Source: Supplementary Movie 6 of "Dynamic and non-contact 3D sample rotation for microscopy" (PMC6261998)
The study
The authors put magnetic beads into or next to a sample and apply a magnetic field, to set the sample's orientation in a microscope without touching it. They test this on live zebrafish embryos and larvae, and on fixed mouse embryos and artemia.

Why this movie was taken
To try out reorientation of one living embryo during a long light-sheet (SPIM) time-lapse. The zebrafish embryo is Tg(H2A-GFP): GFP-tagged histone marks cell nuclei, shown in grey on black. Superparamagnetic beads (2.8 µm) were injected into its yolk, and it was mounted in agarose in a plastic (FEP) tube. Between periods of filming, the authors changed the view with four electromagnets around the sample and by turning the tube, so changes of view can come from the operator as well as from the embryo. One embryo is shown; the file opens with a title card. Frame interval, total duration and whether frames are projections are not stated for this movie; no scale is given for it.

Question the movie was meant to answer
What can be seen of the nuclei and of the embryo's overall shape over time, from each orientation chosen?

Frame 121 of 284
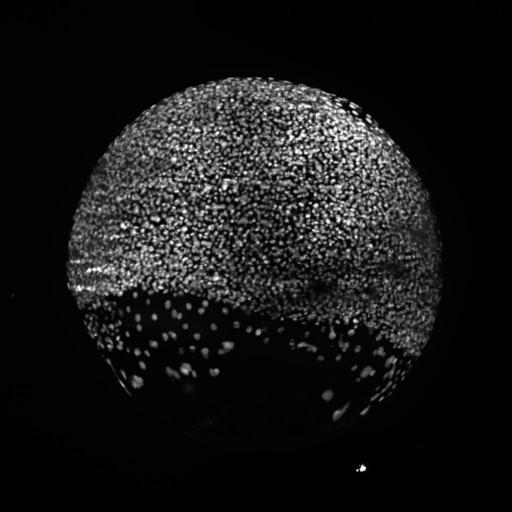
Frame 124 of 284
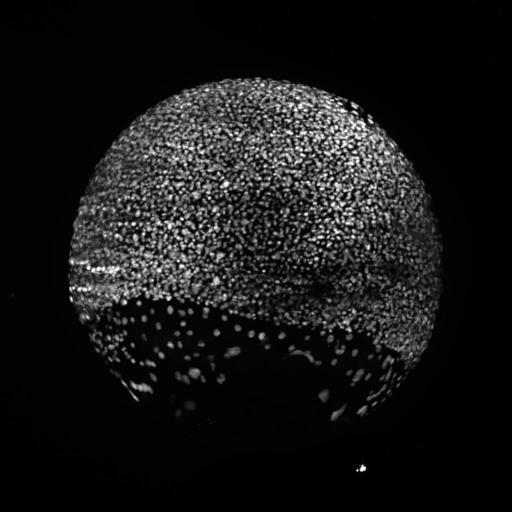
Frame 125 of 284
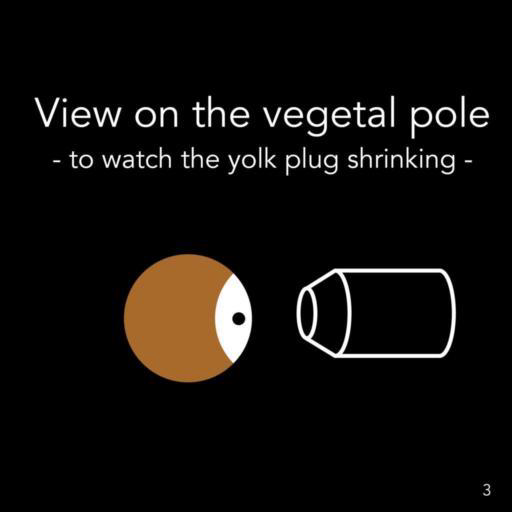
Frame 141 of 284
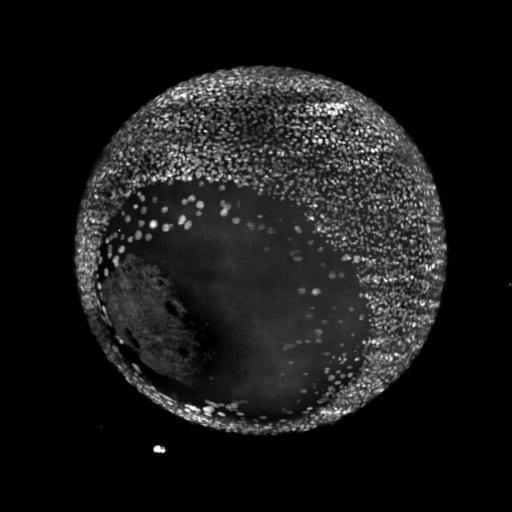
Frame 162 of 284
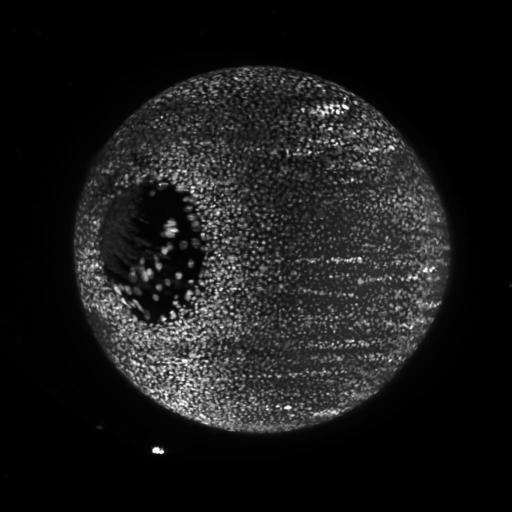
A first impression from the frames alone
A wide gap opens between the large leading nuclei and the deep cells, then closes late. Seen: at frame 89 the deep cells reach almost to the front. By 98 large, sparse nuclei line the margin on one flank. By 114-124 they lead by up to about a quarter of the embryo's diameter. The gap is still present around much of the ring at 141-154, then narrows by 162-170. Established: the yolk syncytial and enveloping layers are coupled and normally lead the deep cells somewhat. Inference: a gap this wide may be a temporary, reversible deep-cell delay, caused by beads, mounting or light, or by internalisation taking cells from the margin. A whole-embryo roll moves both layers together, so it cannot make the gap.

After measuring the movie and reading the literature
Leading nuclei outrun a mostly paused cell margin
In the one zebrafish embryo filmed, large sparse nuclei came to lie up to about a twelfth of the egg's circumference ahead of the dense cell margin, which hardly advanced meanwhile, and the gap shrank as the yolk hole closed; whether this is normal or exaggerated was not tested.

Three fronts cross the zebrafish yolk in epiboly: deep cells, the enveloping layer over them and the yolk syncytial layer beneath. Is the wide gap between sparse leading nuclei and dense deep cells here more than that ordinary order? The test that would decide, matched uninjected siblings with all margins labelled, cannot be run on these files, so the cause stays open.

The gap is real in this one embryo. At frames 89 and 93 the fronts agree within two degrees in 5 of 5 sectors. By frame 124 a gap of at least 9 degrees exists in 5 of 5 (one unreliable), and of 20 or more in 3 of 5, with a maximum of 31 on the left flank. That maximum is about 185 micrometres by the Fig. 4g scale bar. Between frames 96 and 124 the deep margin moved 2 degrees or less in 3 of 4 reliable sectors, and 8 in the other; the leading front advanced 12-31 in all four. Nuclei ahead are larger in 18 of 19 bins and dimmer in all. Calling them syncytial or enveloping-layer is inference.

Several results go against a simple story. Tracks on the left flank show nearly no advance after frame 106, though the front reading still rose; the tracker favours slow nuclei. The mid-right margin is unreliable, and left and right margins drift oppositely, suggesting slight roll. In the vegetal view the gap holds at 15-24 degrees until about frame 160, then falls to 3. Gap over plug radius is fairly steady from frame 149 to 166 (0.54-0.71), so the late closure is largely what finishing epiboly requires. Before that it is lower (0.36-0.44), and the change coincides with a jump in the front reading.

The likeliest reading, about 60%, is ordinary: the textbook deep-cell pause after half epiboly while other layers continue. Control embryos elsewhere show syncytial nuclei beyond the enveloping layer at 90% epiboly. But other controls keep these nuclei with the blastoderm margin or keep enveloping and deep layers together, and knockdowns there look more like this embryo. A reversible delay from injection, mounting or light remains possible; the paper's check begins at 1 dpf.

The paper pictures the gap in Fig. 4g without remark. Neither of the 2 other movies opened can test it. Nearest known result: syncytial nuclei leading the margin after aplnra knockdown. What is left as new is a measured opening and narrowing in a single embryo, of modest interest.

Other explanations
1. Exaggerated transient deep-cell delay from handling (injection, beads, mounting, light, temperature), about 25%. For: wide uneven gap; controls in checks look tighter. Against: embryo closes and forms head and tail; paper reports no delay in injected embryos, but shows only 1-4 dpf, which would miss this. Untested.
2. Syncytial nuclei released forward, as in aplnra knockdown, about 8%. For: same look. Against: the deep margin itself is nearly still in 3 of 4 sectors. Not separable without a membrane marker.
3. Weak deep-cell adhesion in this embryo, about 3%. For: resembles knockdowns. Against: closes.
4. Artefact (roll, tilt, projection, missed dim deep cells), about 4%. For: left and right deep margins drift in opposite directions; mid-right detection fails; axis assumed. Against: gap seen by eye and measured on both flanks and in two views; a roll shifts both fronts together.

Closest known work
Nearest: PMC2783034 (opened), syncytial nuclei ahead of the blastoderm margin after aplnra knockdown, with the margin in controls. Same: nuclei ahead of the blastoderm. Differs: knockdown; no gap opening and closing described in the passages read.
PMC3798184 (opened): control syncytial nuclei beyond the enveloping layer at 90% epiboly; deep-cell delay with ethanol. Same: order of fronts. Differs: stained embryos, one stage.
PMC3008747 (opened): cofilin knockdown leaves enveloping layer 2-3 cell rows ahead; controls synchronous. Differs: knockdown, enveloping layer rather than syncytial nuclei.
PMC2700972 (opened): a cell-free zone between deep cells and syncytial layer is mentioned; E-cadherin needed for deep-cell epiboly.
PMC2853574 (opened): deep cells fail to migrate in Chp morphants.
PMC8585776, PMC12132318: opened; no normal lead width in passages read.
Left as new: only a measured opening and narrowing in one embryo; no new mechanism.

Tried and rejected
Brightness-threshold margins failed in the dim centre and right; nuclear density replaced them, still failing in mid-right. Nuclear tracking was noisy and biased to slow nuclei; its result on the left flank goes against continued advance after f106 and is reported. Cross-correlation for roll gave inconsistent shifts. 'Late catch-up' as special recovery: tested against plug size, not supported for f149-166, open for f141-148. Duplicates, exposure and drift rejected. Eight literature searches found no wild-type measure of syncytial lead over deep cells; absence from these searches is not absence from print.

